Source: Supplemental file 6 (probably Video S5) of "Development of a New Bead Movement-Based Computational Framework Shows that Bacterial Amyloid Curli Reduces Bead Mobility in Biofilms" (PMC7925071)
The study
The authors add 1-µm fluorescent, negatively charged glyoxylate beads to living biofilms of Enterococcus faecalis, Salmonella Typhimurium and Escherichia coli, with or without the amyloid protein curli, and track the beads by time-lapse confocal microscopy.

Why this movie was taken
It is one of a set comparing the biofilms. It most likely shows the S. Typhimurium curli mutant (csgBA), but the text cites Video S5 inconsistently and the wild type is possible; the file has no strain label. Green is SYTO 9, which stains the DNA of the bacteria, not the matrix; red is the beads. Single 3D view in a green box with axis ticks (10, 20; unit not printed, probably µm). The biofilm was grown on a coverslip, washed, and inverted onto a slide, without flow. About 20 stacks of 0.5-µm slices were taken, 50 to 60 s each, for about 18 to 20 min in total; no clock is printed. A bead moving during a stack may look elongated.

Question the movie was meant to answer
Do the beads and the biofilm change position over time, and if so, how much and where?

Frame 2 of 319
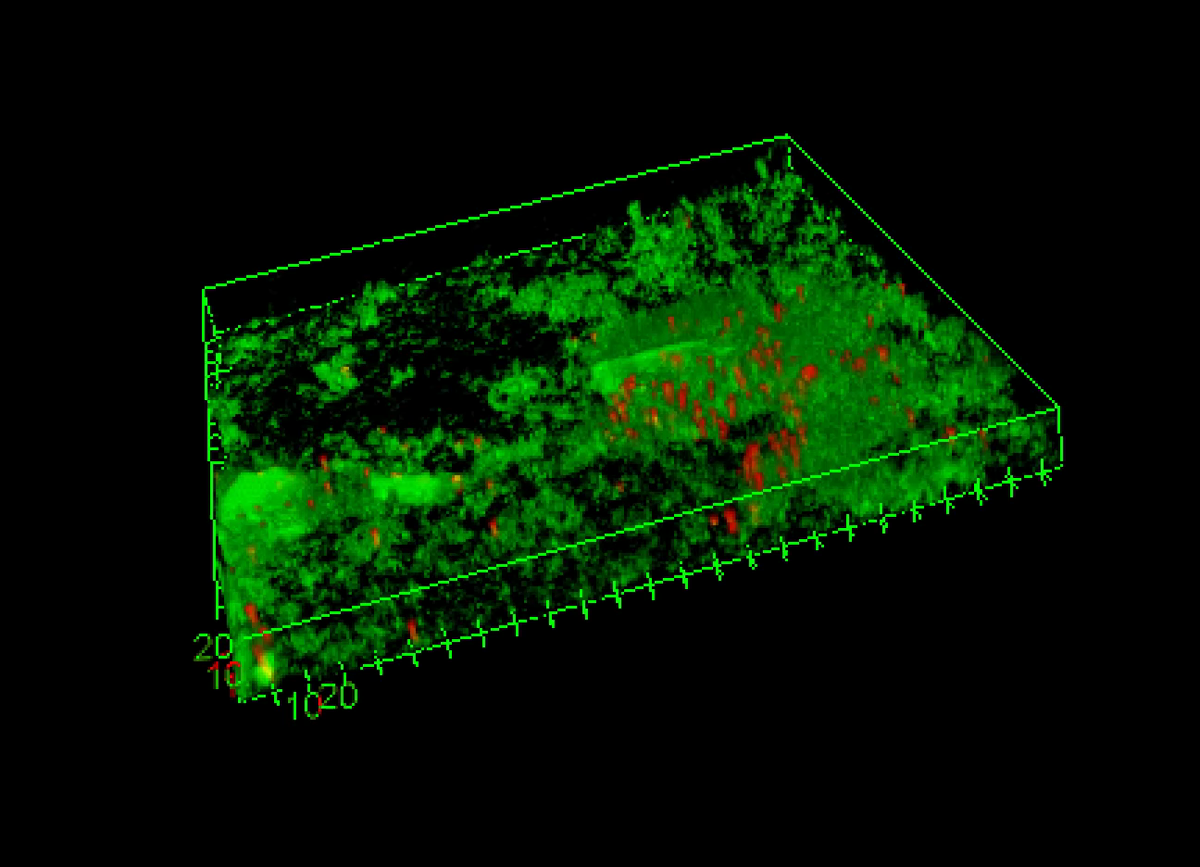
This is a surface-attached bacterial community, most likely *S.* Typhimurium lacking curli (csgBA), although the wild type cannot be excluded. SYTO 9 reports the cells' DNA; the matrix that binds cells to each other and to the glass is unstained. In *Salmonella* biofilms that matrix typically combines curli amyloid fibres with cellulose and other polymers, and curli normally stiffens it and strengthens adhesion. The added beads, about as wide as a bacterium, test how firmly the community holds its contents: a bead in a tight network should stay put, whereas one in a loose network or open fluid could jiggle, drift or be carried with moving cells.

At the start the biofilm is uneven. Cells form a thin, broken lawn with nearly bare gaps, interrupted by a few dense mounds where SYTO 9 is brightest and smooth, probably tightly packed cells. Beads are crowded on and around the largest mound and sparse over the lawn, so they probably lodged where biomass could catch them, though uneven settling could do the same. Overlap with SYTO 9 in this projection does not prove embedding. Many beads are stretched in a similar direction, which fits optical blur along depth better than independent motion. One time point cannot yet show whether anything is moving.

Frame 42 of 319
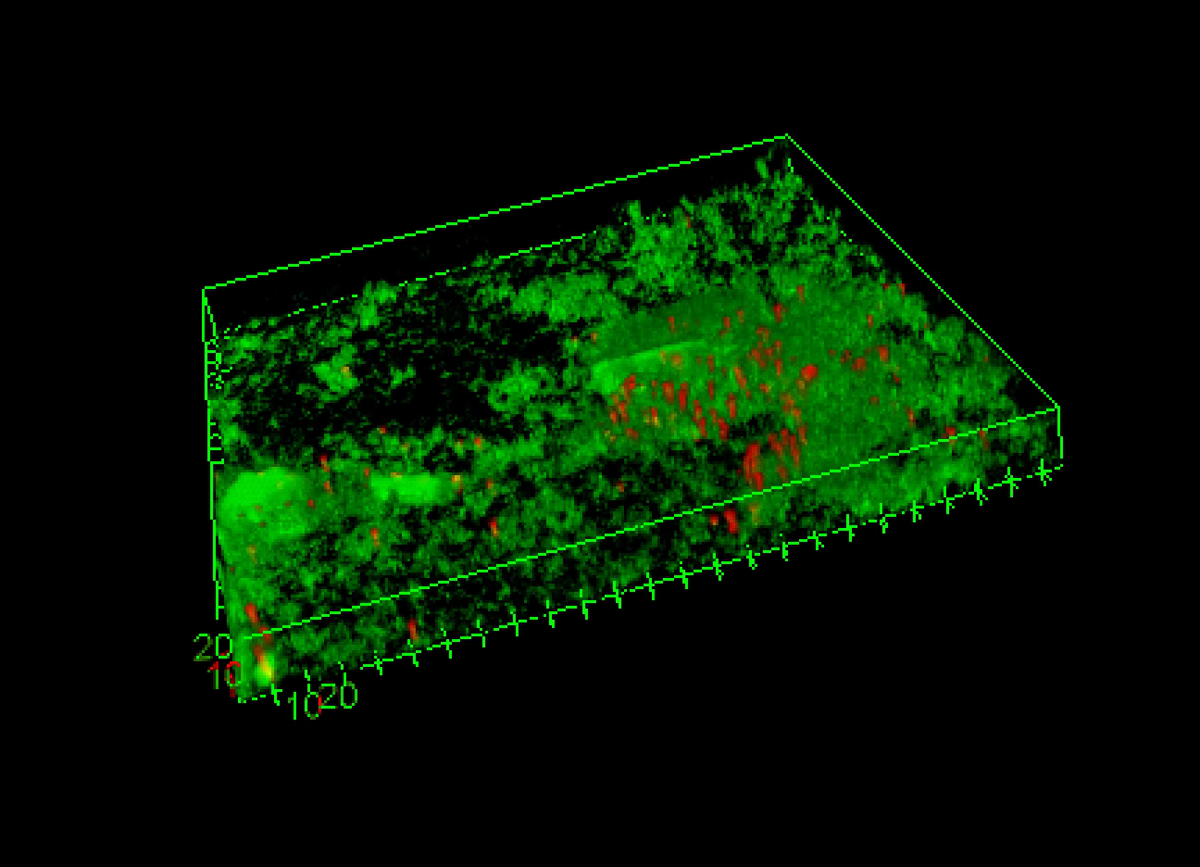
The biofilm is holding its beads in place over this short interval, which spans one stack step and so about one minute. Beads on the largest mound, beside the smaller mounds and out in the thin lawn keep the same positions and spacing, with no drift visible at this resolution. A free 1-µm bead in still water would typically wander about ten micrometres in that time, so these are probably stuck to cells, matrix or glass, or lodged between them. Their stretched shapes also persist, which favours depth blur over motion during scanning.

The mounds keep their outlines, as expected of cells bound into a cohesive mass. Only the fine SYTO 9 texture of the sparse lawn changes, which could be loosely tethered cells shifting or just scan noise. If this is the csgBA mutant, cellulose or other adhesins may be enough to hold beads on this timescale without curli.

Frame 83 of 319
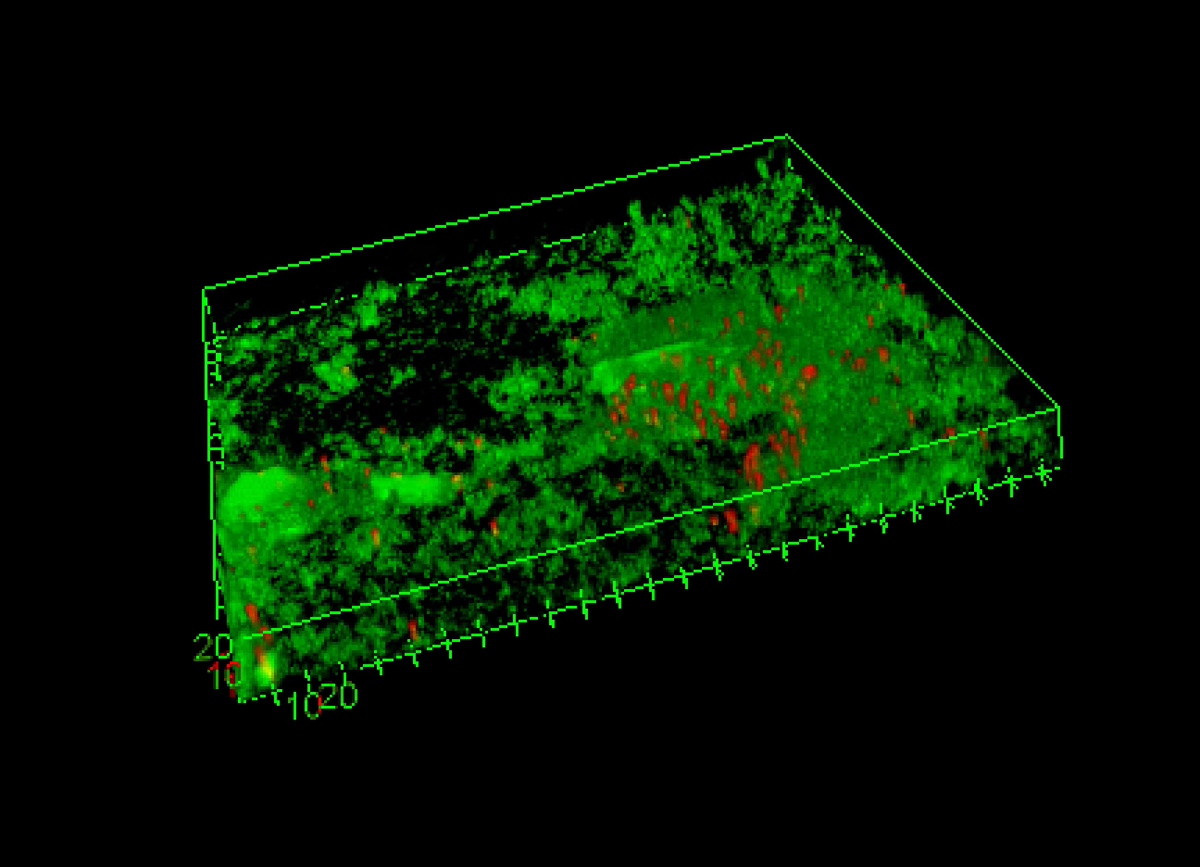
The biofilm still holds its beads and its shape, now four stacks or about three and a half to four minutes in. Beads on the largest mound, around the smaller mounds and in the open lawn keep their neighbours and shift by only a few tenths of a micrometre at most, far less than the twenty or so that a free bead would typically wander. Neither the cell masses nor the lawn is visibly flowing or swelling. That lawn beads stay about as still as mound beads suggests that attachment to cells or glass can be enough, without burial in dense biomass.

The small shifts point the same way for most cell patches and beads, which fits movement of the whole sample or stage better than beads working loose. SYTO 9 in the thin lawn is slightly brighter than at the start, so the lawn shows no sign of losing cells. Further dye uptake, a slightly different imaged depth or display scaling could explain this as well as cell growth, and the interval is too short to judge growth.

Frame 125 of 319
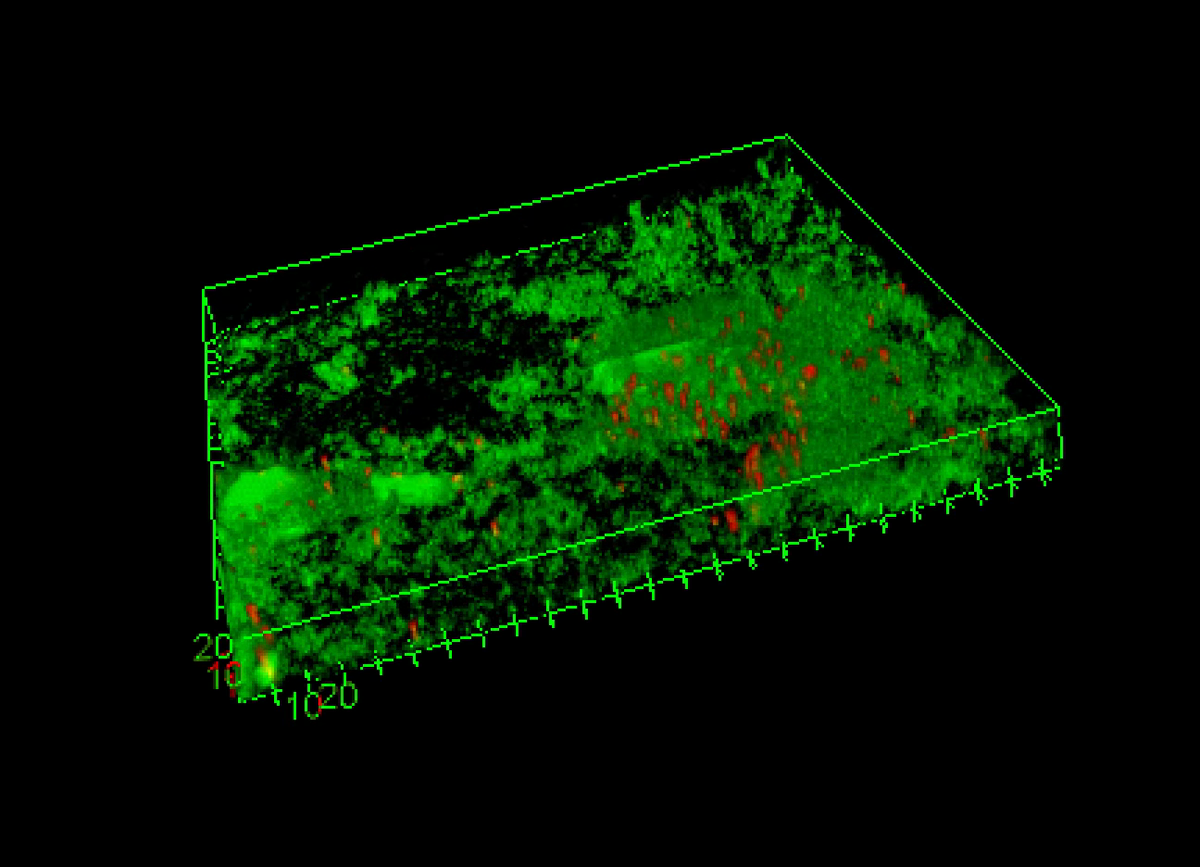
The biofilm remains mechanically quiet at about six to seven minutes. Beads on the largest mound, beside the smaller mounds and in the lawn keep their neighbours, with no shift as large as a bead's width. Small cell clumps standing alone in the sparse area also keep their shape and place, so they are probably anchored directly to the glass rather than held by a mound.

This stillness shows that thermal motion is not visibly moving the beads, but it does not show that the matrix is stiff. Without flow, little force acts on the community, and in other biofilms viscous relaxation under load takes many minutes (a common value is 18 minutes, PMC8352988). Smaller rattling within matrix pores could also go unseen with a stack only about once a minute.

What does change is brightness. Bead signal on the largest mound is weakening, and SYTO 9 dims on top of the mound in the near left corner while it brightens slightly in the lawn. Opposite changes in different places do not fit bleaching alone; a small shift in imaged depth is possible, and no clump has left.

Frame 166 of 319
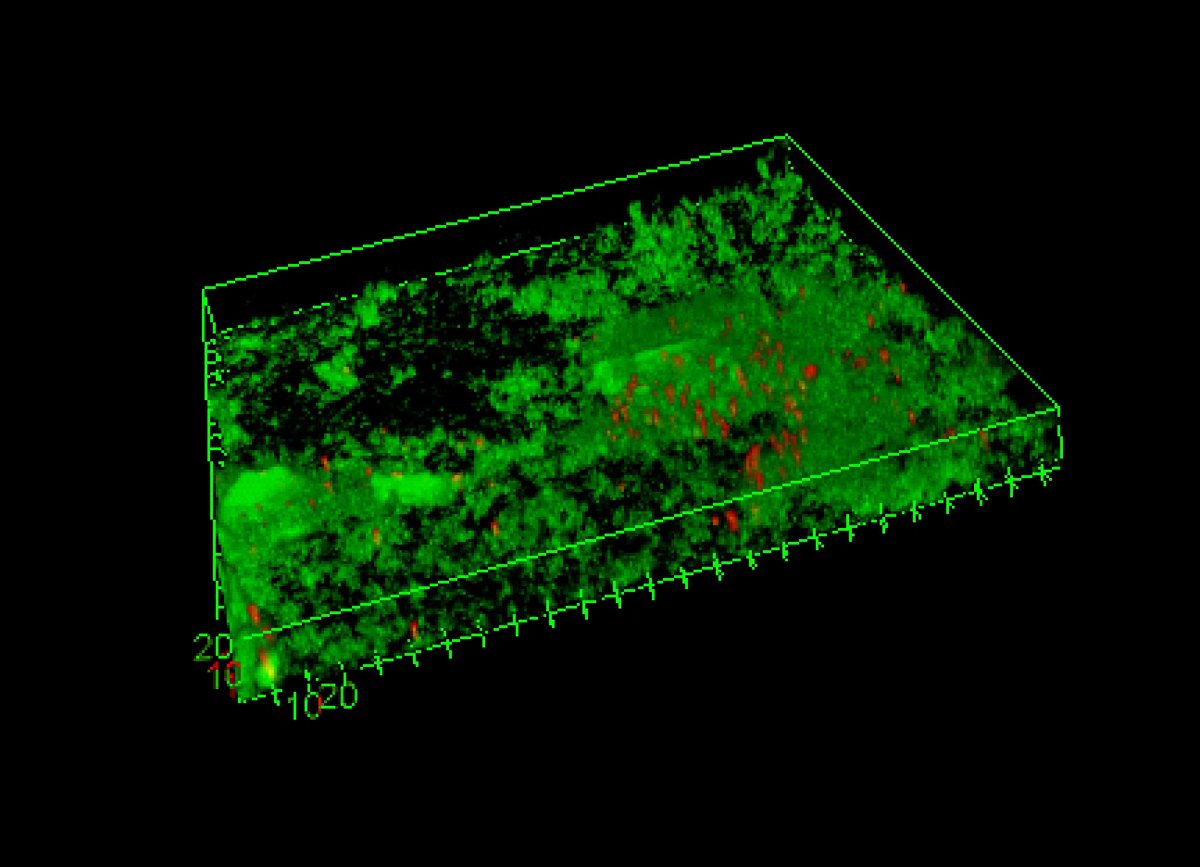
The biofilm still shows no rearrangement at about eight to ten minutes. The mounds and isolated clumps keep their outlines, and the beads on and between them keep their neighbours. Most cell patches and beads have crept about 0.3 to 0.5 µm the same way, as a moving sample or stage would carry them, and beads at the near corner beside the left-hand mound have crept about 0.7 µm. Cells do not visibly push the beads apart by growing, although ten minutes is short compared with a likely division time in a washed biofilm without fresh medium. Flagellar swimming, if any cells are motile, is not displacing the beads visibly either.

Beads on the upper part of the largest mound fade more than the others, a few by half or more, as the bright facet there narrows. SYTO 9 in the front and back lawn keeps rising slightly, and the lit area in the nearly bare gap has not shrunk, so there is no sign of single cells being lost. Beads leaving the imaged depth or becoming covered by cells could explain the uneven fading; bleaching alone would not readily do so.

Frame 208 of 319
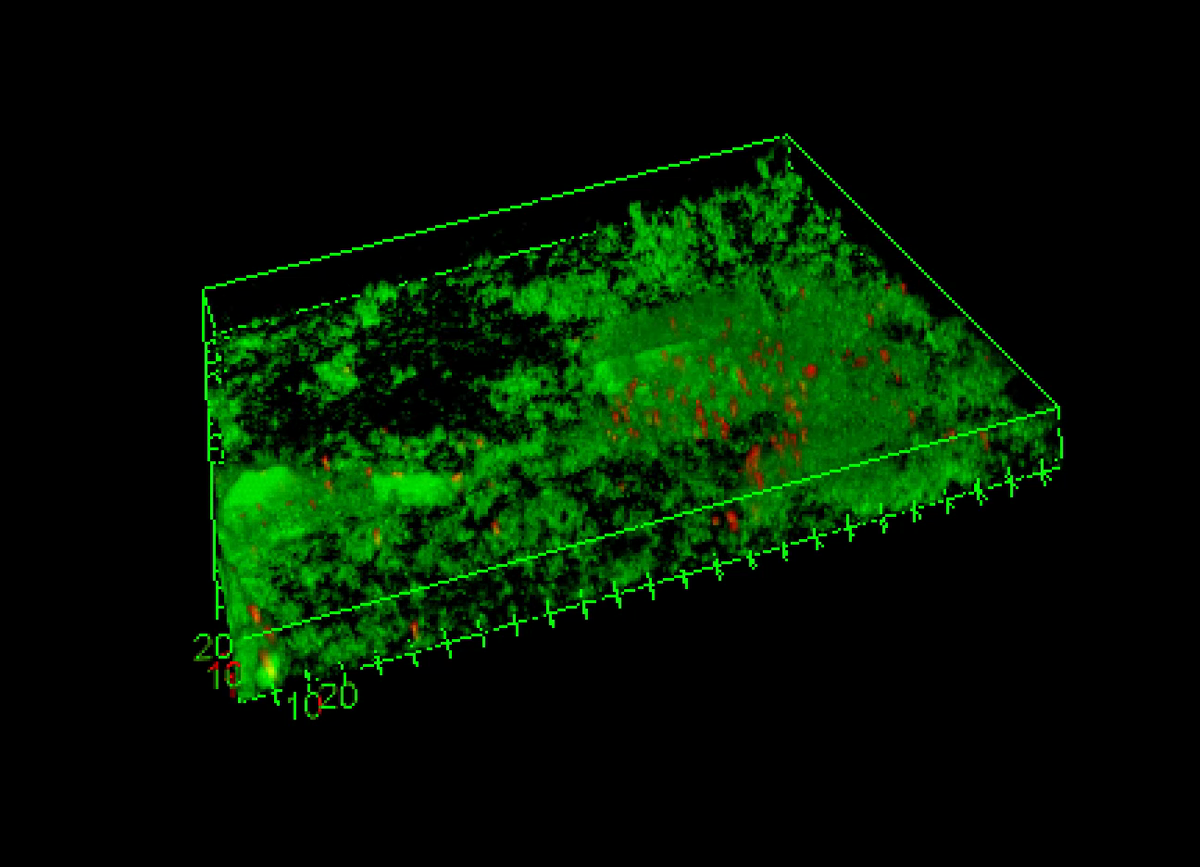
The biofilm still keeps its beads and its architecture at about eleven to thirteen minutes. Beads on the largest mound, along the smaller mounds and in the lawn hold the same pattern, and the lone clump in the nearly bare gap keeps its shape along with the bead signal on it.

The longer record rules out rapid wandering but reveals slow, steady creep. Lawn and small-mound beads and the cell patches around them have moved together by about half a micrometre, and beads at the near corner by about one. Because cells and beads move together, drift of the sample or stage probably explains most of it; the extra movement in the corner may be local. A free bead would have diffused tens of micrometres, so the bonds holding beads to cells, matrix or glass probably persist for minutes or longer, or each bead has many contacts that rarely release together.

Beads high on the largest mound continue to fade, several strongly, while SYTO 9 in the lawn is brighter than at the start and no clump departs. If curli is absent here, other attachments are sufficient under these unloaded conditions.

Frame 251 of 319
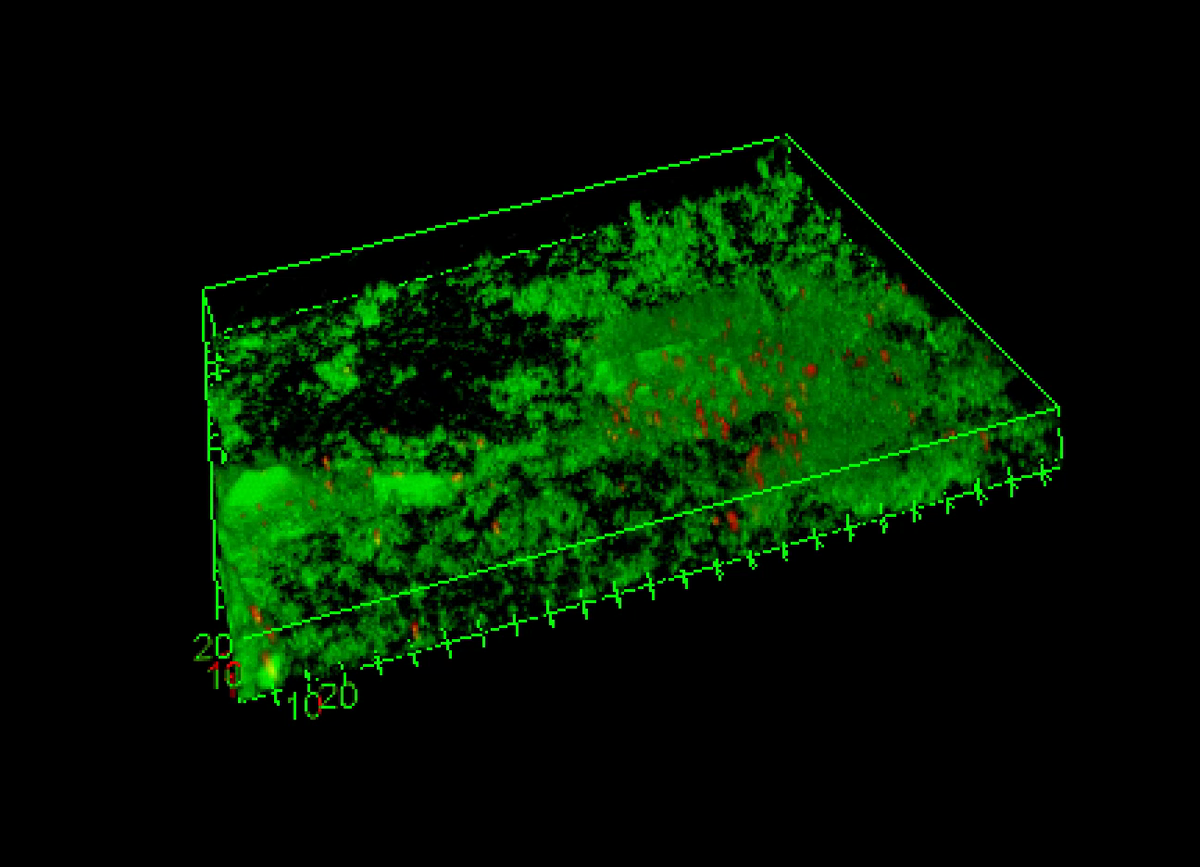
The biofilm keeps its beads in register to about thirteen to sixteen minutes. Beads in the lawn, around the smaller mounds and at the foot of the largest mound keep the same neighbours, and the lone clumps stay anchored in the sparse area. The common creep continues, and beads in the near corner have now moved about 1.4 µm, roughly twice as far as most others.

The clearest change is on the largest mound. Its crisp, bright SYTO 9 facet, which has been narrowing gradually, is now patchy, and about a quarter of the beads on the mound's upper part have faded to less than half their starting signal, some nearly to nothing, while many at its foot and in the lawn stay bright. The fading follows height on the mound, so a small shift in the imaged depth that takes the mound's upper part out of view is a likely cause. Settling of the mound or beads becoming covered by cells would look similar. A smooth, bright facet of this kind may itself be where the imaged volume cuts through the mound, rather than a region of unusually tight packing.

Lateral holding of the beads still stands, while vertical movement remains unresolved.

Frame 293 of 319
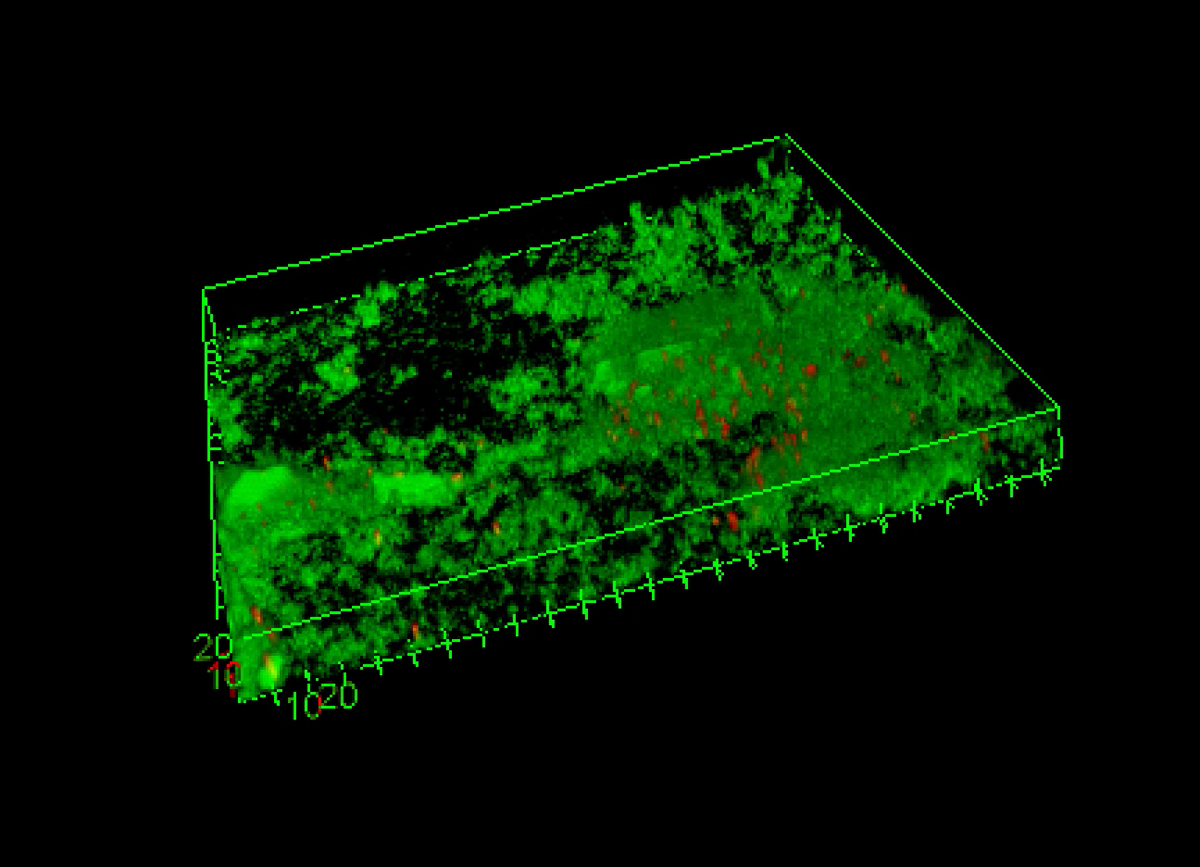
The biofilm still has its cells and beads in the same arrangement at about sixteen to nineteen minutes. Mounds, lone clumps and beads keep their places relative to one another, but they are drifting together within the fixed imaging volume: most have moved 0.5 to 1 µm since the start, about a bead's width or less, and beads in the near corner about 1.7 µm.

The beads' negative charge should oppose contact with bacterial surfaces, which are usually net negative too. Retention probably therefore involves salt screening that permits short-range adhesion, or physical trapping among cells and polymers. Mechanical trapping is more plausible in the mounds, whereas isolated lawn beads may be stuck to cells or glass.

Beads on the upper part of the largest mound have fallen to about half their starting peak signal on average, and nearly a third are much fainter than that, whereas some beads at its front and in the lawn have hardly dimmed. SYTO 9 is no longer rising in the lawn but stays above its starting level, so there is no sign that sparse cells have been lost.

